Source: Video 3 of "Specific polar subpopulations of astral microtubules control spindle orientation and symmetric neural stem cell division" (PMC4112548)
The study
The authors image dividing progenitors in embryonic mouse brain tissue, live and fixed, and test how astral microtubules and the cortical linker protein LGN relate to spindle orientation and division type.

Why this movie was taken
It is one of three untreated examples comparing progenitor types. It follows a basal progenitor (a cell that has left the ventricular surface and divides basally), classed as neurogenic because it expresses Tis21::GFP. The tissue is a living coronal slice of dorsolateral telencephalon from an E14.5 Tis21::GFP mouse. DNA is labelled with the vital dye Hoechst 33342; the chromosome plate serves as the readout of spindle orientation. The frames are a single greyscale panel, presumably the DNA channel, with no label, clock or scale bar. The caption gives 3 min intervals and 18 min in total, but the file has only 5 frames, so exact frame times are unsure.

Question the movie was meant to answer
Does the orientation of the chromosome plate in this cell change over time, and by how much?

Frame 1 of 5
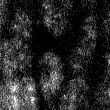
A basal progenitor is a cortical precursor that has left the ventricular surface, having lost its apical attachment, and divides deeper in the wall. Its Tis21::GFP expression marks it as neurogenic, and such cells usually divide once to give two neurons. In mitosis its chromosomes condense and line up midway between the spindle poles, so the plate lies perpendicular to the spindle. Astral microtubules reach from the poles to the cortex, where LGN, with NuMA and dynein, can pull on them and turn or hold the spindle. In apical progenitors, orientation bears on how the apical membrane is shared out. A basal progenitor has no such domain to split, so its spindle may be less constrained; this untreated movie tests how far its plate turns.

Hoechst shows a crowded tissue of mostly elongated nuclei with diffuse, patchy DNA, as expected of interphase progenitors and young neurons. No compact, bright plate is clear yet. The central cell is the likeliest subject: its DNA curves around a dimmer pocket and is densest along one flank. That could be chromatin condensing or gathering in prophase or prometaphase, but an interphase nucleus with a Hoechst-poor nucleolus, or two overlapping nuclei, would look similar at this noise level. I therefore cannot assign a plate angle yet.

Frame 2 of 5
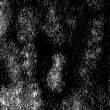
The central progenitor has gathered its chromosomes into a compact plate and now looks to be in late prometaphase or metaphase. DNA that curved around a dim pocket has become a narrow bar flanked by DNA-free cytoplasm. This supports the mitotic reading of frame 1 over an interphase nucleus with a nucleolus. The pocket was probably the centre of a prometaphase chromosome ring around the forming spindle. Kinetochore microtubules and motors such as CENP-E and the chromokinesins would then have brought the chromosomes to the equator. Alternatively, a tilted plate rolled until it was seen edge-on, which would itself be spindle rotation.

The plate lies roughly along the long axis of the neighbouring nuclei, about 10° off it, so the spindle should run across that axis. This is the first usable angle, and no rotation can be measured from it yet. The plate's sideways shift matches that of the nuclei on both sides, so it is tissue drift. Along the nuclei's long axis, however, the DNA centre moved slightly against the flanking nuclei, as DNA cleared from one end of the mass; that small part probably belongs to chromosome gathering inside the cell.

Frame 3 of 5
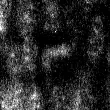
The progenitor's spindle has probably swung round before anaphase. Its chromosome plate, which lay nearly along the neighbouring nuclei in the last frame, now lies mostly across them, a turn of roughly 50–60° in the image plane: nearer 50° if the plate's bent end is counted, about 60° for its straight part alone. Flanking nuclei keep their orientation and shift only slightly, so the tissue did not turn the plate. If the spindle is perpendicular to the plate, its axis now runs closer to the nuclei's long axis. The two ends of the plate are indistinguishable, so this is the smallest turn that fits, with any tilt in depth uncounted. If the earlier bar was still forming, some of the change could be chromosomes rearranging rather than the spindle turning.

Cortical dynein pulling unevenly on astral microtubules probably supplies the torque, with little holding the spindle at one angle; neither the motors nor LGN are visible here. The plate has also moved along the nuclei's long axis, by about 0.4 of its own length after allowing for tissue shift, as off-centre pulling could cause. One end bends into a fainter tail, perhaps chromosomes not yet aligned or a tilted plate edge, so late prometaphase remains possible. The chromatids have not visibly separated.

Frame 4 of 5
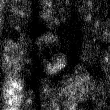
The basal progenitor has entered anaphase and is pulling its sister chromatids apart. Its single plate has been replaced by two smaller, compact DNA masses on either side of where it lay, with a dim gap between them. The checkpoint must therefore have been satisfied and separase must have cut cohesin; shortening kinetochore fibres and spindle elongation then probably separated the sets. The masses curve toward each other, as if peripheral chromosome arms trail behind their kinetochores. The fainter set may lie partly out of focus, so the division axis may tilt in depth.

The sets have separated roughly 15–20° off the neighbouring nuclei's long axis, nearly perpendicular to the straight part of the plate in frame 3. This supports a real spindle turn before anaphase, with little further net change in its average axis. The individual sets are some 20–30° out of parallel, so small late adjustments remain possible. Cytokinesis should cut between the sets, across the nuclei's long axis, but Hoechst cannot show a furrow or daughter fate.

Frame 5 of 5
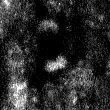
The basal progenitor has carried anaphase further, to late anaphase or early telophase. Its sister chromatid sets are now nearly one and a half times as far apart, with a DNA-free gap and no visible bridge or lagging chromosome. Antiparallel microtubules sliding in the midzone and cortical dynein pulling on the asters probably drive this spindle elongation. Nearly all of the displacement is by one set, and the nucleus just beyond it moved away by about the same distance, while nuclei on one flank barely moved along that axis. The elongating cell may have pushed that nucleus ahead, or the tissue there may have drifted, so this is weak evidence for asymmetric pulling.

The separation axis lies about 10–15° off the neighbouring nuclei's long axis, against 15–20° before, a difference within measurement error. The sets still are not parallel, so their individual tilts are a poor guide to the spindle axis. Overall, the large turn came before anaphase and the axis then largely held, suggesting orientation was set before anaphase began. Tilt in depth remains unmeasured. Hoechst shows neither a furrow nor the daughters' fates, so a symmetric neurogenic outcome is expected, not shown.

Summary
A basal progenitor divides away from the ventricle without an apical domain to partition. Its spindle aligns the chromosomes and separates them, while astral microtubules, through LGN, NuMA and dynein at the cortex, can turn it; Hoechst shows only the DNA. Five frames at the stated 3 min interval span 12 min, not the caption's 18. Most sister clips checked fit 3 min steps, so 12 min is the likelier span, though frames could have been left out. In frame 1 (0 min) the DNA curved around a pocket, in hindsight probably prometaphase. By frame 2 (about 3 min) the chromosomes formed a bar roughly along the neighbouring nuclei. By frame 3 (about 6 min) the bar lay mostly across them, one end hooked. Anaphase had begun by frame 4 (about 9 min), and by frame 5 (about 12 min) the sets were about 1.4 times farther apart, with no visible bridge. The axis therefore turned before anaphase and then largely held; frame 3 could be late prometaphase or metaphase.

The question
Yes, the plate orientation changes, by at least roughly 50–60° in the image plane between frames 2 and 3, the lower value counting the hooked end. Flanking nuclei did not turn with it, so tissue rotation is not the cause. Frames 4 and 5 then show only a small shift of the separation axis, about 5–10°, within error. Because that axis is nearly perpendicular to the straight part of the frame 3 plate, it supports a real spindle turn.

The movie answers partly: a large change is clear, but its exact size and path are not. The plate's ends look alike, depth tilt is unmeasured, and the frame 2 plate may have been immature. In the paper's untreated proliferating apical example, the formed plate varied by only about 15° over four frames, but one cell of each type cannot show that basal progenitors generally rotate more.

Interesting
1. The frame 3 plate is hooked and sits off-centre in the DNA-free space, yet anaphase has begun by the next frame. Late alignment during turning, or unequal cortical pulling, could explain this. Confidence is moderate for the shape, low for the cause. Image centromeres, spindle poles and membrane in 3D at shorter intervals.

2. Nearly all of the anaphase displacement from frame 4 to 5 is by one set, while the other stays in place, and the nucleus beyond the moving set shifts about as far. This could mean unequal pulling, or a cell lengthening toward its more yielding side, but uneven tissue drift is a strong rival, so confidence is low. Track poles against the membrane, measure daughter volumes, and ablate the asters on either side.

3. The final axis lies within about 20° of the neighbouring nuclei's long axis. Cell shape or crowding may guide the spindle where there is no apical domain. The alignment is fairly clear here, but one cell could align by chance: at E10.5–12.5, Tis21-positive basal progenitors divided with nearly random cleavage planes (PMC2398773). Compare final axis with 3D cell shape across many basal progenitors, with and without LGN or astral microtubules.

